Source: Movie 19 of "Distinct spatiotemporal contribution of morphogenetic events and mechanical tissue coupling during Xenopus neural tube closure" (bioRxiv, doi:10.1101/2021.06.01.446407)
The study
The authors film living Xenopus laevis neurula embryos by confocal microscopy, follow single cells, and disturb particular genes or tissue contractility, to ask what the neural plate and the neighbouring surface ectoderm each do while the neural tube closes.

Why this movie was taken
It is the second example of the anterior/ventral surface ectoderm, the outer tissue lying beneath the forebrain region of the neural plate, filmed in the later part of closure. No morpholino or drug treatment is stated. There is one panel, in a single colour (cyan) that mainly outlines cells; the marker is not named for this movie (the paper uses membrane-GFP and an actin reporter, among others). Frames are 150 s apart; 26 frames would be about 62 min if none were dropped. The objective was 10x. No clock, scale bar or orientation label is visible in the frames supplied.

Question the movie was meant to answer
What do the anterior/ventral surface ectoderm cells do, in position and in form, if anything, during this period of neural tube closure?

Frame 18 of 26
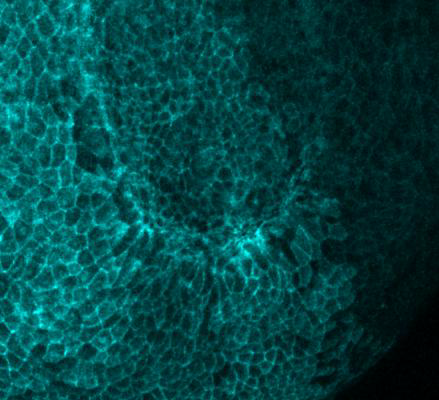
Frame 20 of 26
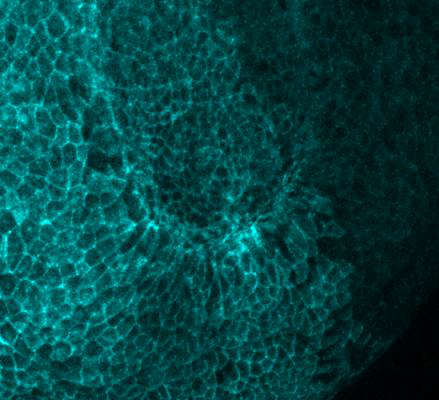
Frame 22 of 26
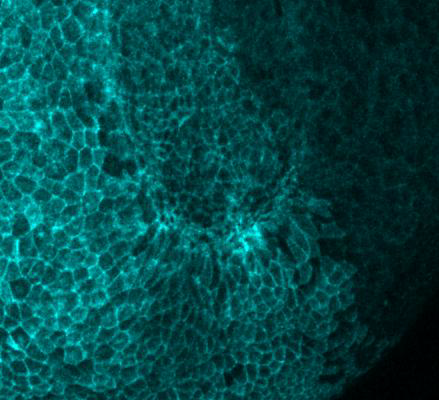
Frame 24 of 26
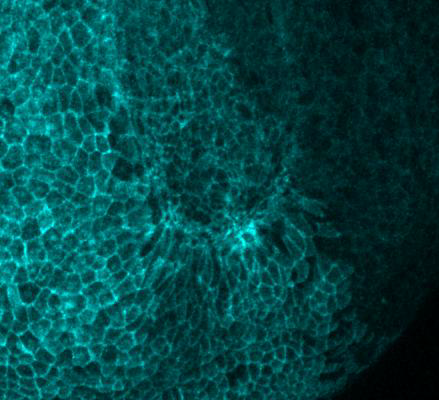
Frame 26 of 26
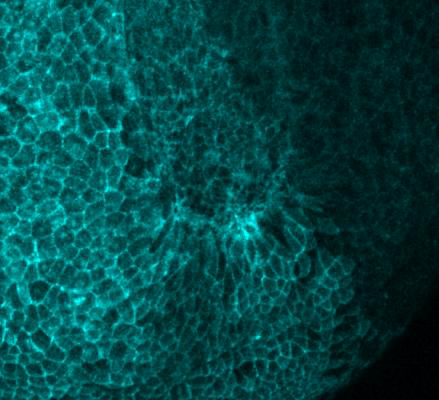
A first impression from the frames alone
Ectoderm cells form two asters centred on discrete foci instead of one fan centred on the plate. Seen: slender cells converge on the convergence point and on the second bright cluster, and from about frame 22 the convergence point is a knot of tiny bright-edged cells. Uniform plate shrinkage would predict one smooth radial field. Inference: tension is concentrated at two corners of the rim, perhaps where folds and anterior ridge meet or where cells constrict most. The foci exist from frame 1, before the asters are clear, so they may organise the pattern. Crowding at sharp corners is an alternative.

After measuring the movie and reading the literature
One fan of ectoderm cells, not two asters
Late in closure of the frog brain plate, the skin cells below it line up in one broad fan pointing into the narrowing plate, and do not form two stars around the two bright spots on its rim.

As the frog neural tube closes, the surface ectoderm below the forebrain plate changes from a cobbled sheet into slender cells that point at the plate. The first reader proposed two asters around two bright spots on the anterior rim, with tension concentrated there. The tests that would settle tension, ablation and myosin or actin imaging, cannot be run on this movie.

The spots are real and present from frame 1, and they approach each other as the rim narrows. The slender cells are real too. The late asters are not. In 6 of 6 tested late frames from two embryos, cell axes fit one fan better than two centres at the spots. In this movie one centre inside the plate scores 0.68-0.76 and two spots 0.20-0.34. Two freely placed centres do no better and lie close together inside the plate. Between the spots, cells run nearly parallel, across the rim. The same measurement recognises synthetic asters, and moving the hand-placed spots and outline did not change the winner in any late frame.

Several results went the other way. At frame 1, before the fan, two spots fit slightly better than a fan (0.13 against -0.22), though all models fit poorly; frame 10 is undecided. Early membrane between the spots lies along the line joining them, which an early mutual pull could produce. Immediately beside the left spot the plate-centroid model does worse than two spots at frames 22 and 26, although the best-fit fan does better. Segmented single cells support the fan at frames 18 and 22 but not decisively at 26. So an early or weak local influence of the spots is not excluded.

The simplest cause is ordinary and inferred: ectoderm attached to a narrowing, folding plate aligns with its edge. Radial about the plate and normal to its rim cannot be told apart. The image appears to be mem-GFP (Suppl. Fig. 3E), so brightness more likely marks crowded or folded membrane than tension; that too is inferred.

The paper already reports the elongation and draws a single fan for the other embryo, as does its published version in text. It does not discuss the spots in the passages read. The mouse semi-rosette looks similar but centres on a true zippering point.

One side result: mid-fan tissue narrows to 0.43 and 0.51 of its width in the two embryos with little projected lengthening. Three other patches in this movie do lengthen, projection may hide more, and the plate's published narrowing would predict it. It needs three-dimensional cell outlines.

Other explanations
1) Two asters at frames 18-26: about 5%. Rejected in 6 of 6 frames. A weak local pull at the left focus is not excluded.
2) Foci pull on one another early, before the fan: about 20%; fits frame 1 only, one embryo, no force data.
3) Radial about the plate centroid or normal to the rim: not separable.
4) Crowded or folded membrane makes the clusters bright: about 65% as source of brightness; tiny bright-edged cells in a mem-GFP image, no depth data, inferred.
5) Ectoderm purse string or integrin anchorage as in mouse: about 10%, untested here.
6) Drift, saturation or repeated frames: under 5%.

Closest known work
Nearest: PMC9340557 (opened at passages), the published version: same anterior ectoderm elongation, 'stretched along the dorsoventral axis' by the folding plate. Left as new: only the measured orientation field ruling out late asters, and a possible sideways-compaction component. PMC10733383 (opened at passages): constricting cells passively elongate neighbours in Xenopus; similar mechanism, different tissue. PMC7008250 (opened at passages): mouse surface ectoderm semi-rosette at one integrin-rich zippering point; similar look but a true focal structure. PMC8126771 (opened at passages): mouse hindbrain purse strings. PMC6069860 (opened at passages): mouse ectoderm gathers at the closing point, then is released.

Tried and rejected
Two free centres: no gain over one. Watershed cell axes: too few cells to decide at f26 and Movie 18 f30. Automatic focus tracking lost the left focus at f23, so later positions are by eye. My first report used the early along-rim alignment as evidence against the foci; that is withdrawn, since an axis between two foci also points at them, and frame 1 favours the foci. Movies 7, 8, 17 not testable. First forward-backward strain run printed nothing; rerun in checks.

